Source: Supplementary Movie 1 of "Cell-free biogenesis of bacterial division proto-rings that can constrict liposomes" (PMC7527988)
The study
The authors make E. coli division proteins from DNA in a reconstituted cell-free expression system (PUREfrex 2.0) and test how they organise with purified FtsZ, a GTPase that polymerises, on flat lipid membranes and inside liposomes. FtsA is a protein that anchors FtsZ to membrane.

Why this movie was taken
It belongs to the flat-membrane experiments. There are no cells. FtsA was expressed directly on a supported lipid bilayer with 3 µM purified FtsZ labelled with Alexa Fluor 647; only FtsZ fluorescence is shown (greyscale, brighter means more FtsZ). FtsA and the lipids are not labelled. Small cropped regions play on the left; arrows lead to their kymographs on the right, made from pixel intensities along the outline of an ellipse drawn by the user on the first image. Kymographs: position vertical (bar 1 µm), time horizontal. The opening part is labelled TIRF, with three regions and time axes of 0 to 242 s. The movie also includes SIM (structured illumination) recordings; the last frame, two crops without label or kymograph, is probably from these. Their timing is not known here.

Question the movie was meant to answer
How is FtsZ arranged on the membrane, and does its fluorescence pattern change or stay the same over time?

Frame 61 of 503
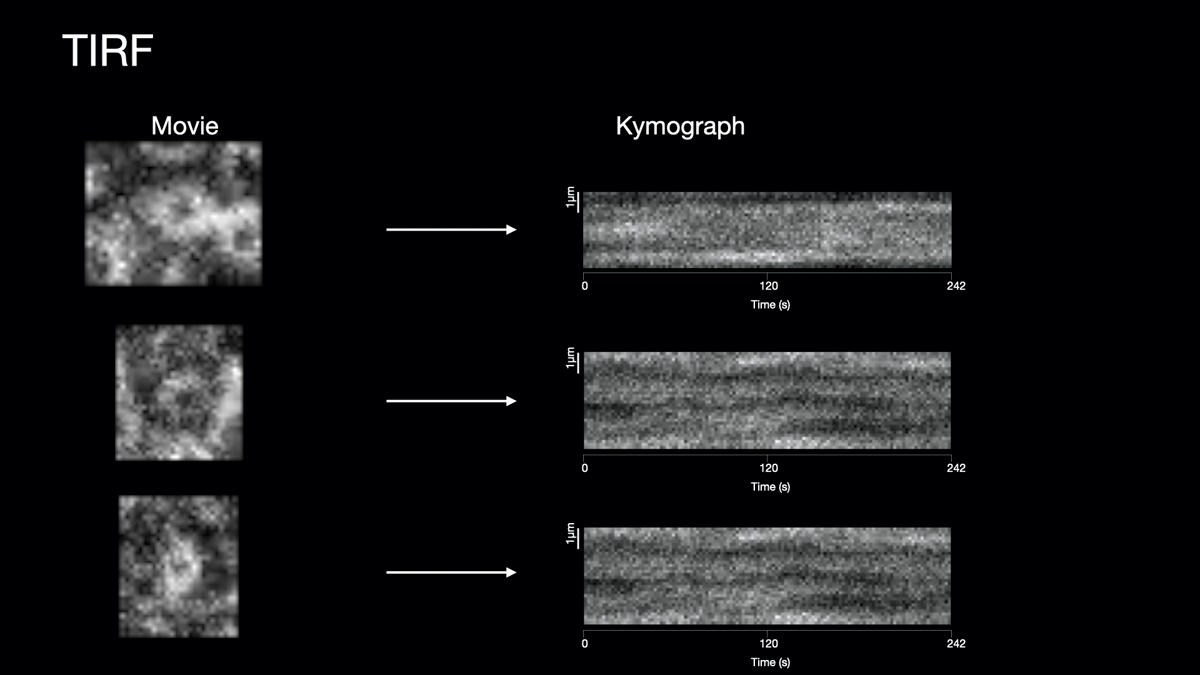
FtsZ is on the membrane here, gathered into uneven patches and rough, ring-like structures around dimmer centres. In the top region the central ring is joined by a dense bridge to a second loop beside it. FtsZ binds GTP and polymerises into protofilaments, but it has little affinity for lipid by itself. FtsA, made in place by the cell-free system, supplies the link: its amphipathic helix inserts into the bilayer while it grips FtsZ's C-terminal tail. TIRF excites only a thin layer above the bilayer, so the brighter areas are probably dense, FtsA-anchored filaments, though single filaments are not resolved and FtsA is unseen.

The experiment asks whether these assemblies move. In other reconstitutions with purified FtsA, GTP hydrolysis drives treadmilling: subunits join one filament end and leave the other, so rings appear to rotate, and a kymograph around the ring shows repeated diagonal stripes.

The kymographs, which already cover all 242 s, show mainly horizontal bands that brighten or fade slowly, with no clear sustained diagonals. FtsZ density therefore stays largely in place along traced outlines of about 3.8 µm (top) and 4.8 µm (lower two), arguing against persistent, directional treadmilling at this resolution. Subunits could still exchange without shifting the pattern, and noise could hide weak motion. The lower two kymographs look nearly identical, so I would not count them as independent evidence.

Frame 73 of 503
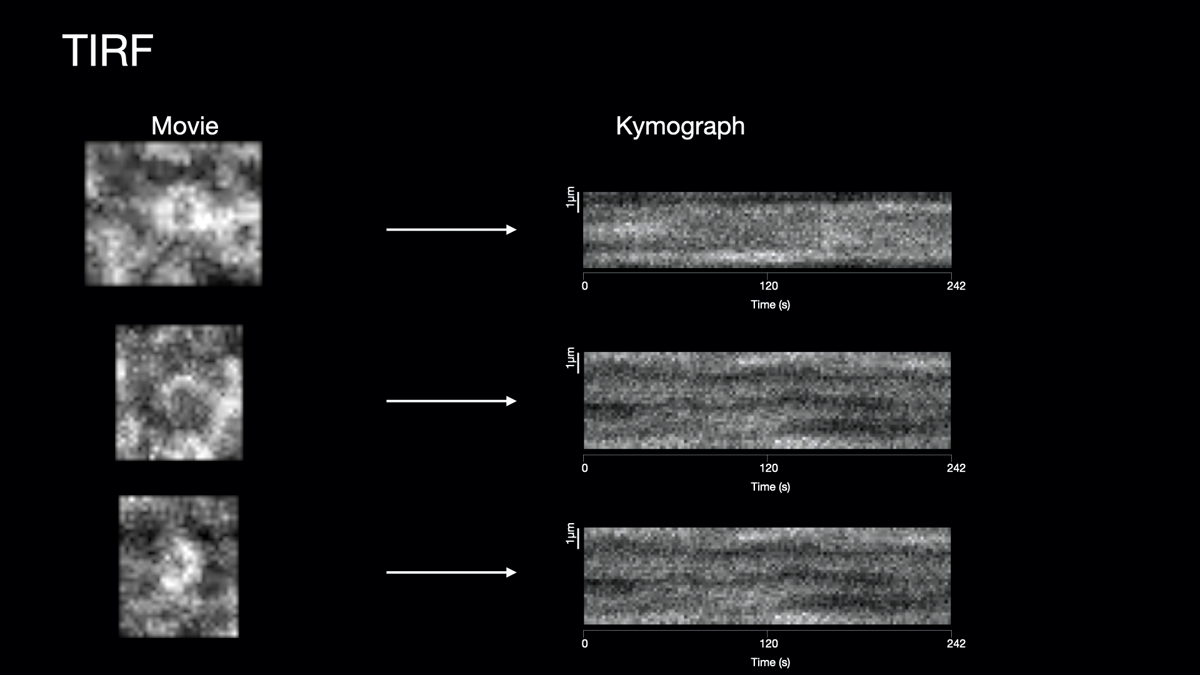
FtsZ fluorescence rises by about a fifth in all three regions together over some 12 s, while the contrast between assemblies and their surroundings hardly changes. The gain is a general veil rather than denser rings. Unbundled FtsZ collecting at the bilayer would do this, but the three regions rise so closely in step that a focus or illumination change is just as possible.

The assemblies themselves hold their positions. In the middle region, the FtsZ loop ends with a broader dim centre beneath a sharper upper arc, more open than before. The top ring stays around the same dim core, still bridged to the second loop, and the bottom one, now more C-shaped, varies no more than it flickers.

No dense spot travels steadily around any ring, which fits the horizontal bands. Filaments may be regrouping laterally or exchanging subunits with the 3 µM FtsZ pool in solution, while FtsA holds the assembly on the bilayer. FtsZ protofilaments can curve, which probably favours closed loops on a flat membrane, but neither curvature nor turnover is resolved here; bleaching recovery or single-molecule tracking would test turnover.

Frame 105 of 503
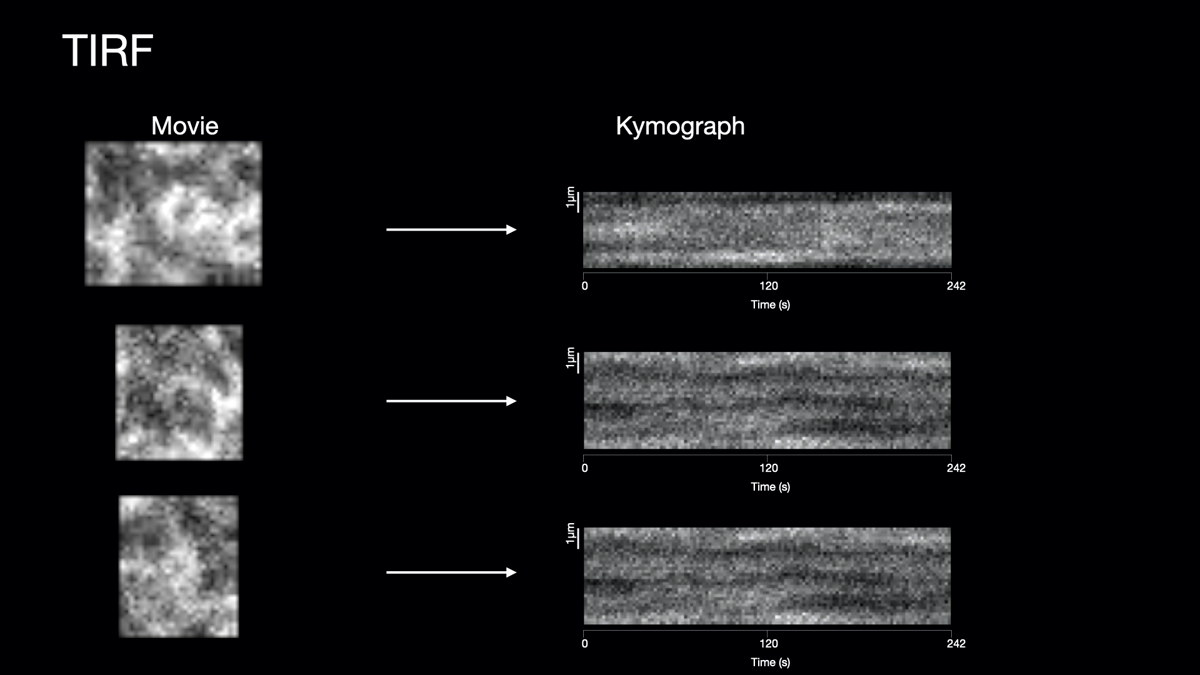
FtsZ fluorescence keeps rising until about 30 s and then levels off, again in all three regions together, so the veil over the assemblies has probably stopped building or the focus has settled. Beneath it the top ring keeps its dim core and its dense bridge to the second loop. The middle loop continues to open: its arc now spans a wider dim area that reaches the dense patch beside it, and that patch strengthens. The bottom assembly looks diffuse at the end because its centre fills to roughly half the earlier contrast, but its rim remains brighter than its surroundings at the same site, so I read this as fluctuation rather than disassembly. Its earlier C shape is best read the same way.

A ring that stays in place suggests a lasting scaffold, with noise or compression hiding part of it. Subunit exchange could add to the flicker. FtsZ at 3 µM is above the roughly 1 µM usually needed for assembly, and the PURE system's nucleotide regeneration probably keeps GTP available. A plain lack of GTP is therefore not the obvious reason for the absence of directional movement. Dense lateral association or the FtsA-to-FtsZ ratio could matter instead, but neither is measured here.

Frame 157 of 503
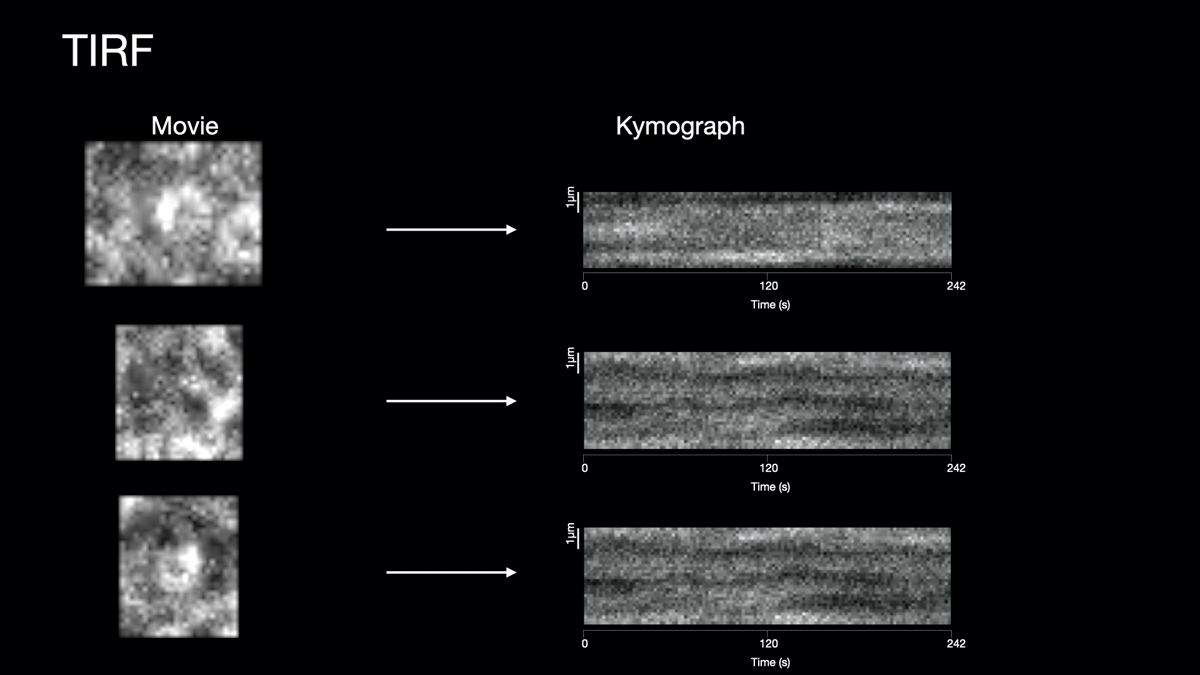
FtsZ loosens the connection between neighbouring assemblies in the top region while both loops keep their sites. The dense bridge between the central ring and the second loop falls to about a quarter of its earlier excess over the surroundings, leaving two separate rings. The central ring stays put, ending brighter on one side. Filaments spanning the gap have probably left the membrane or joined one of the rims; loss in place and sideways regrouping would look the same.

The bottom assembly, diffuse at the start, is again a compact ring in the same place with a dimmer surround, supporting the reading of fluctuation rather than disassembly. The middle region goes the other way: its arc, clear early on, is largely lost, although the dense patch next to it remains.

I see no bright segment advance around a ring in a consistent direction. Local filament gain and loss, or lateral regrouping, could remodel loops like this without directional treadmilling; focus or noise could also contribute. The middle and bottom assemblies behave so differently that their nearly identical kymographs are unlikely to represent both, so at least one pairing is doubtful.

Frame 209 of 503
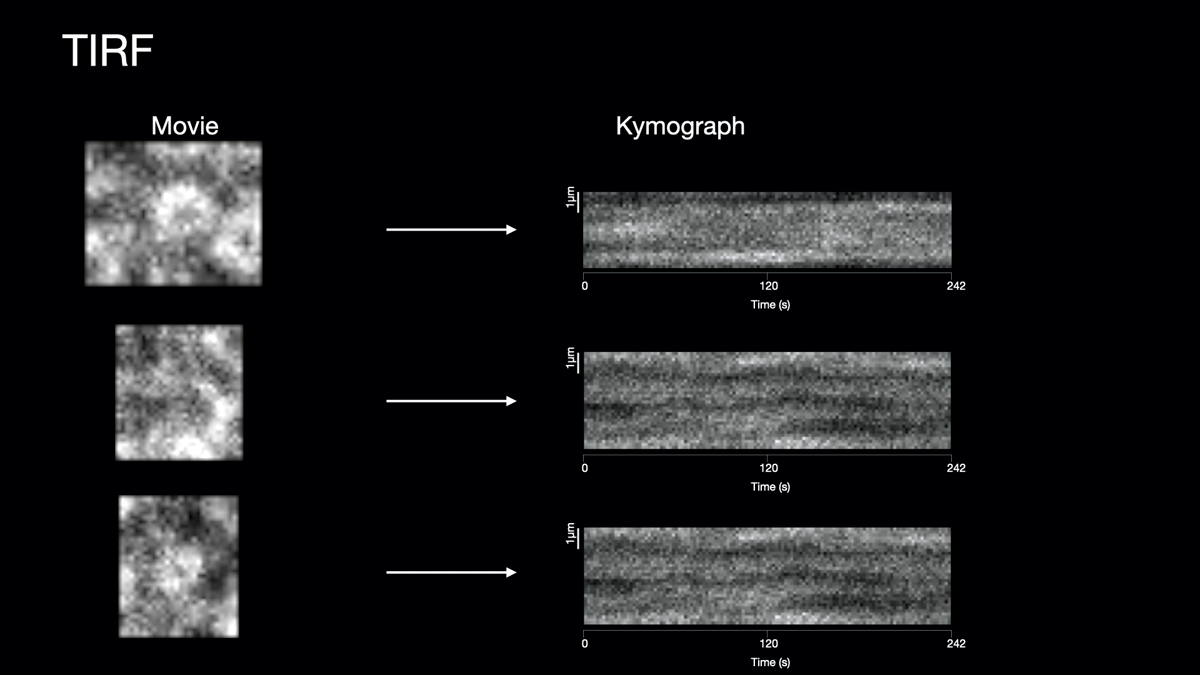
FtsZ is reshaping locally around sites that otherwise persist. The clearest change is in the middle region: the dense patch beside the dim area lengthens early in the interval into a curved band, which remains to the end while the dim area becomes less distinct. As the far end of the band roughly doubles in excess brightness, the original patch loses about a quarter of its own, so the centre of density shifts along the curve. Treadmilling along the band, filaments sliding on the bilayer, or gain at one end with loss at the other could all do this, and single filaments are not resolved. This one shift does not show which. The region has therefore not simply lost its assembly, as my last note might suggest.

The top ring goes from one-sided to more even around its dim core, but its bright side had varied throughout, so I would not call this rotation. Its neighbouring loop persists as a separate ring. The bottom ring sharpens midway and blurs again in place, its familiar fluctuation.

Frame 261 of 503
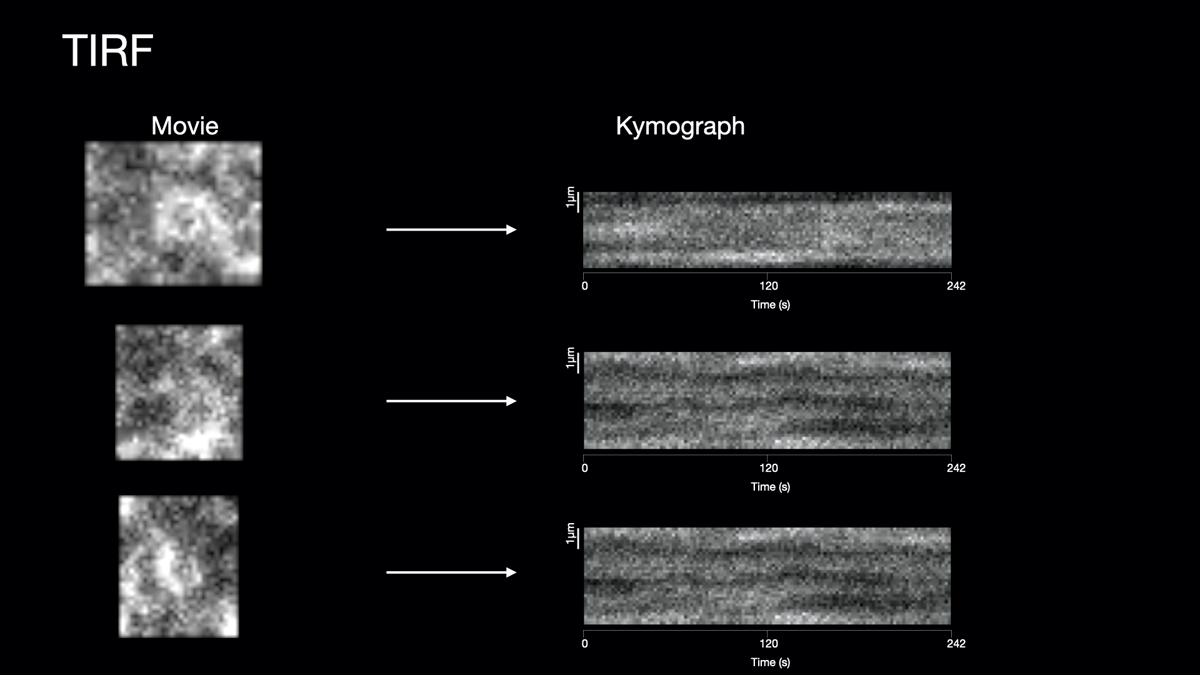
FtsZ keeps its main ring sites, but the connections between neighbouring assemblies change. In the top region the dense bridge between the central ring and the second loop re-forms about midway, recovering most of the strength it had at the start, and it lasts to the end. The second loop keeps a dim centre throughout, so it is rejoined rather than absorbed. Filaments of the two loops have probably regrouped or joined laterally, perhaps as FtsA-anchored filaments diffuse on the fluid bilayer. Local gain between the rings would look the same.

In the middle region it is the original patch that is lost, fading to less than half. The lower part of the curved band persists and the dense area below it strengthens, so the added FtsZ outlasts the patch it grew from. The dim area fills at the same time.

The bottom ring stays well defined at first. From about midway its rim opens on one side, leaving a C that lasts to the end, so this is more than flicker. No dense segment clearly circulates around any ring, so this remains slow local remodelling without visible directional treadmilling.

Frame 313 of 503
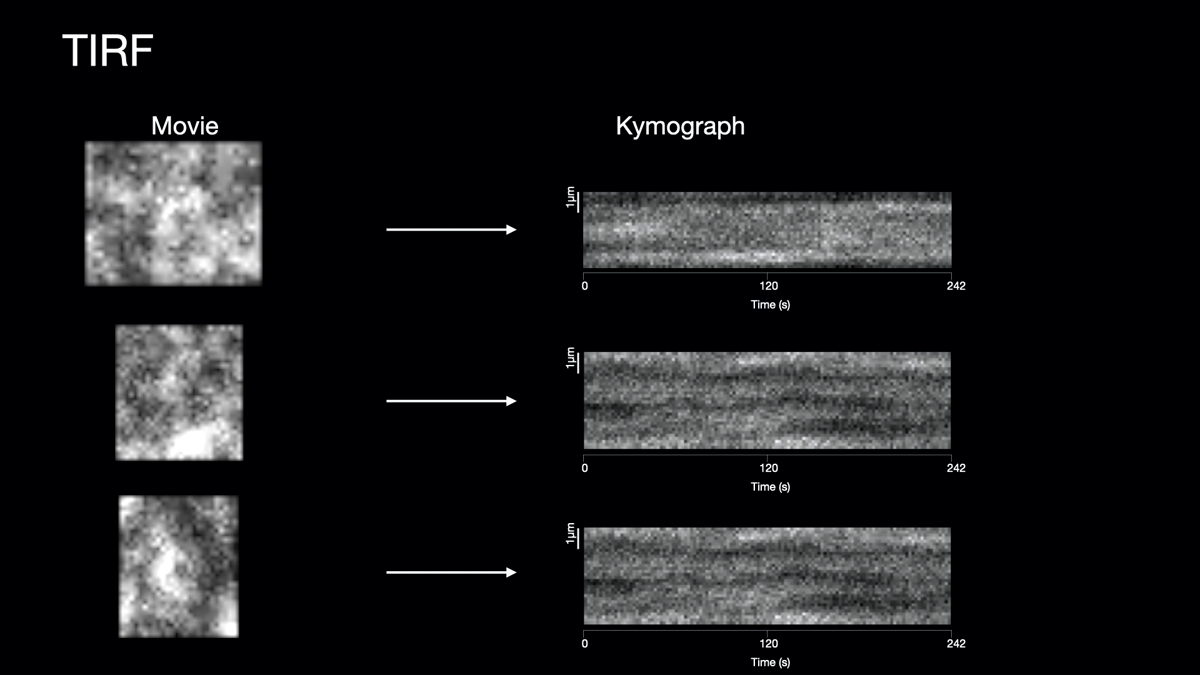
FtsZ weakens in the top ring without losing the ring. Single images become hazy, but averaged over several seconds a rim around a dim core remains at the same site, with about two-thirds of its starting contrast and still about twice that of ordinary patches nearby. The bridge to the second loop thins towards the end, and that loop fades too. Net loss of filaments from the rim, or spreading of FtsA-anchored filaments around it, would explain this. A slow focus change could also lower the contrast.

In the middle region FtsZ is now densest in the area below the former loop, while a faint strand above it appears and strengthens to the end. The bottom assembly changes most: the opening in its rim widens until one whole flank is faint, leaving an elongated, one-sided band on the opposite side. The dense flank stays where it was, so FtsZ has been lost from one side rather than carried around. FtsZ remodelling clearly differs from site to site.

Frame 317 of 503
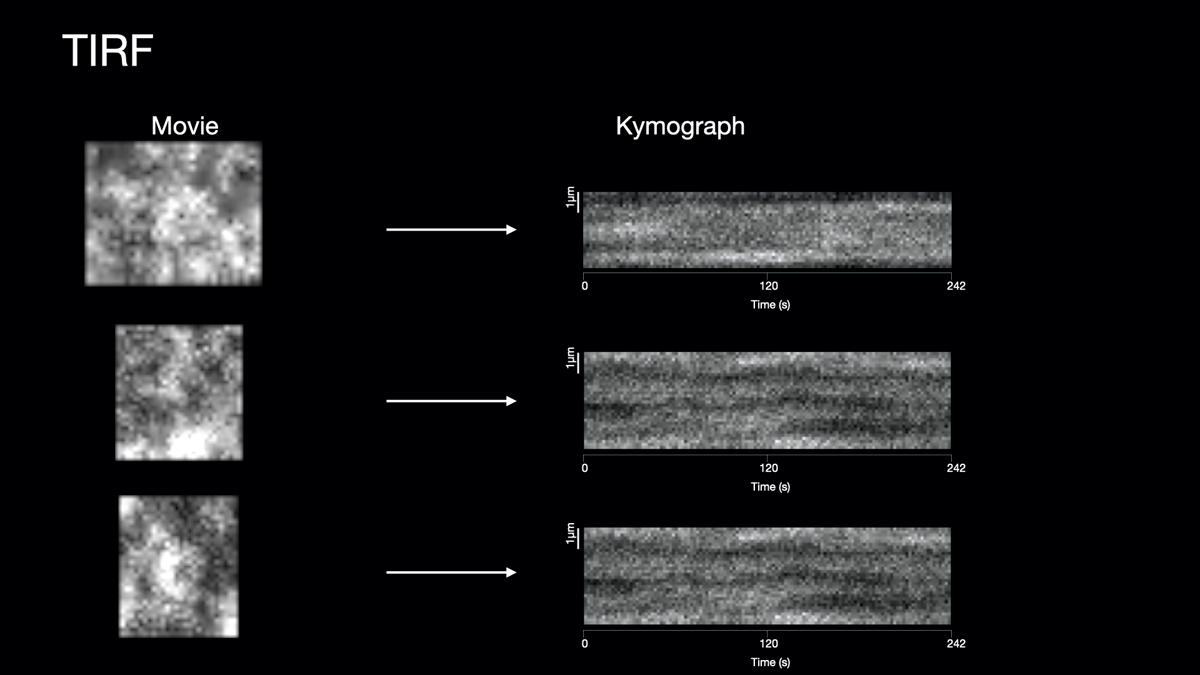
FtsZ shows no lasting rearrangement over this short interval, which holds only two new images about 2 s apart. In the top region a rounded FtsZ outline with a slightly dimmer interior is visible at the central site, then blurs into a dense, grainy patch. The site still holds FtsZ, and the contrast is now too low for single images to show the rim every time. Such a flicker cannot separate a weakened scaffold from noise, and it does not establish that filaments came or went.

The dense area in the middle region stays put. The bottom assembly keeps its dense flank and open side, looking more or less C-shaped from image to image within its usual flicker. Both fit FtsZ held in place by FtsA, perhaps with subunits exchanging inside a stable pattern. So few images add little evidence for or against treadmilling.

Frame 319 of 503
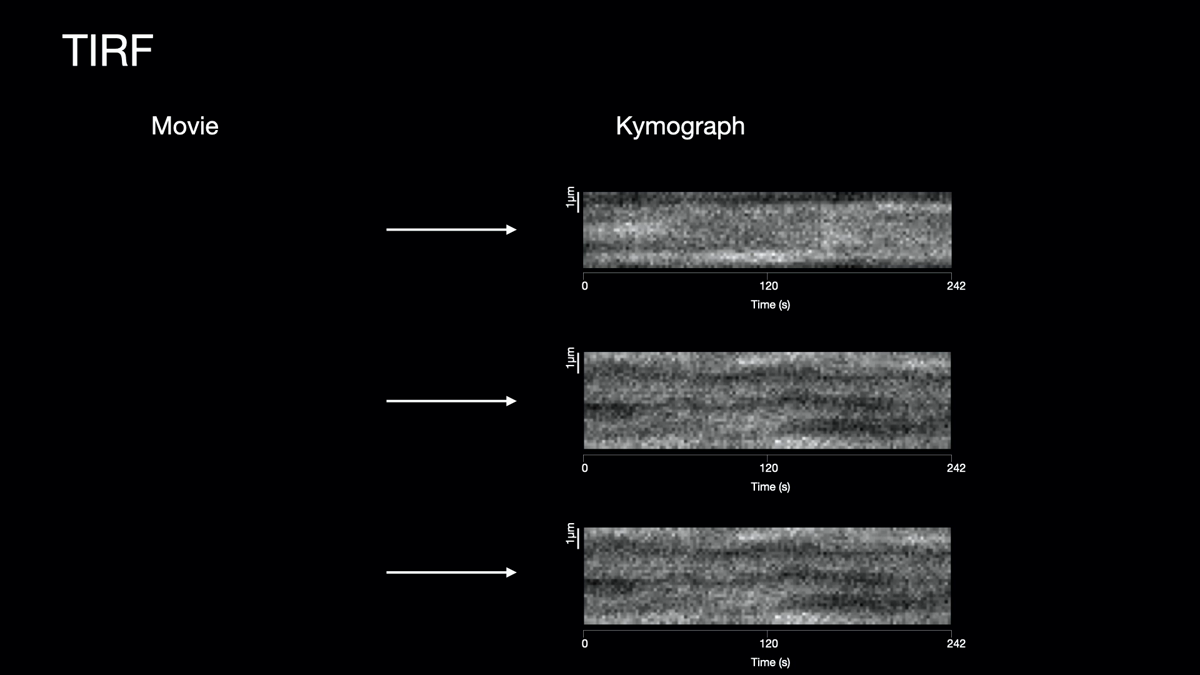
The FtsZ assemblies did nothing that can be read from this interval. All three recordings disappear together between neighbouring frames while their kymographs stay unchanged, so the TIRF clips have ended. Real depolymerisation or release from FtsA would not empty three separate fields at once, background included.

The kymographs are a weaker summary than they look. The top one matches an elongated outline that cuts across the central ring and runs partly outside it, so it does not follow the roughly 0.9 µm rim. The near-identical lower two match neither lower region. Traces taken around the rims themselves show patterns that change over tens of seconds, with a slight clockwise tendency, strongest in the second top loop, but none beyond chance. Rotation of the whole density pattern at 2.5 degrees per second, about 20 nm/s on the central ring, would have stood out. Other membrane-anchored FtsZ rings turn at about 30–34 nm/s (PMC5979038, PMC6016244).

FtsZ probably forms a slowly remodelled scaffold here: on average the pattern keeps about three-quarters of its likeness over a minute and under half over 220 s. Subunit turnover, or slow and partial treadmilling, remains untested.

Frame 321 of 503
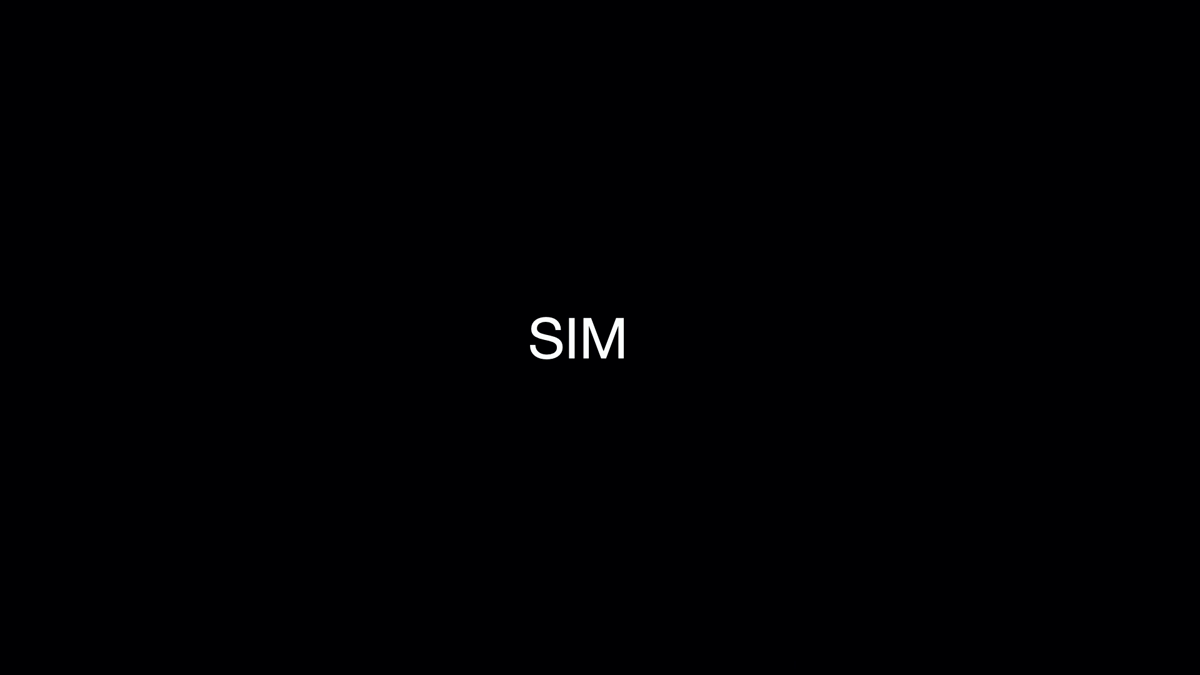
FtsZ is not shown in this interval: a title card announces the SIM recordings, so nothing new can be said about the assemblies. From TIRF, my working picture remains FtsZ held on the bilayer by FtsA in a slowly remodelled network, with no visible directional treadmilling.

SIM can test part of that picture, since it resolves roughly twice as finely as conventional fluorescence, to about 100–120 nm. If the blurred patches and rims are FtsZ bundles, they should separate into curved strands or clearer rings; if they are mostly dense, disordered clusters, they should stay granular. An FtsZ protofilament is only about 5 nm wide, so even a sharp strand could contain several side by side. SIM also builds each image from several exposures, so fast movement could blur or create false texture, and subunit exchange within a stable strand would still be hidden.

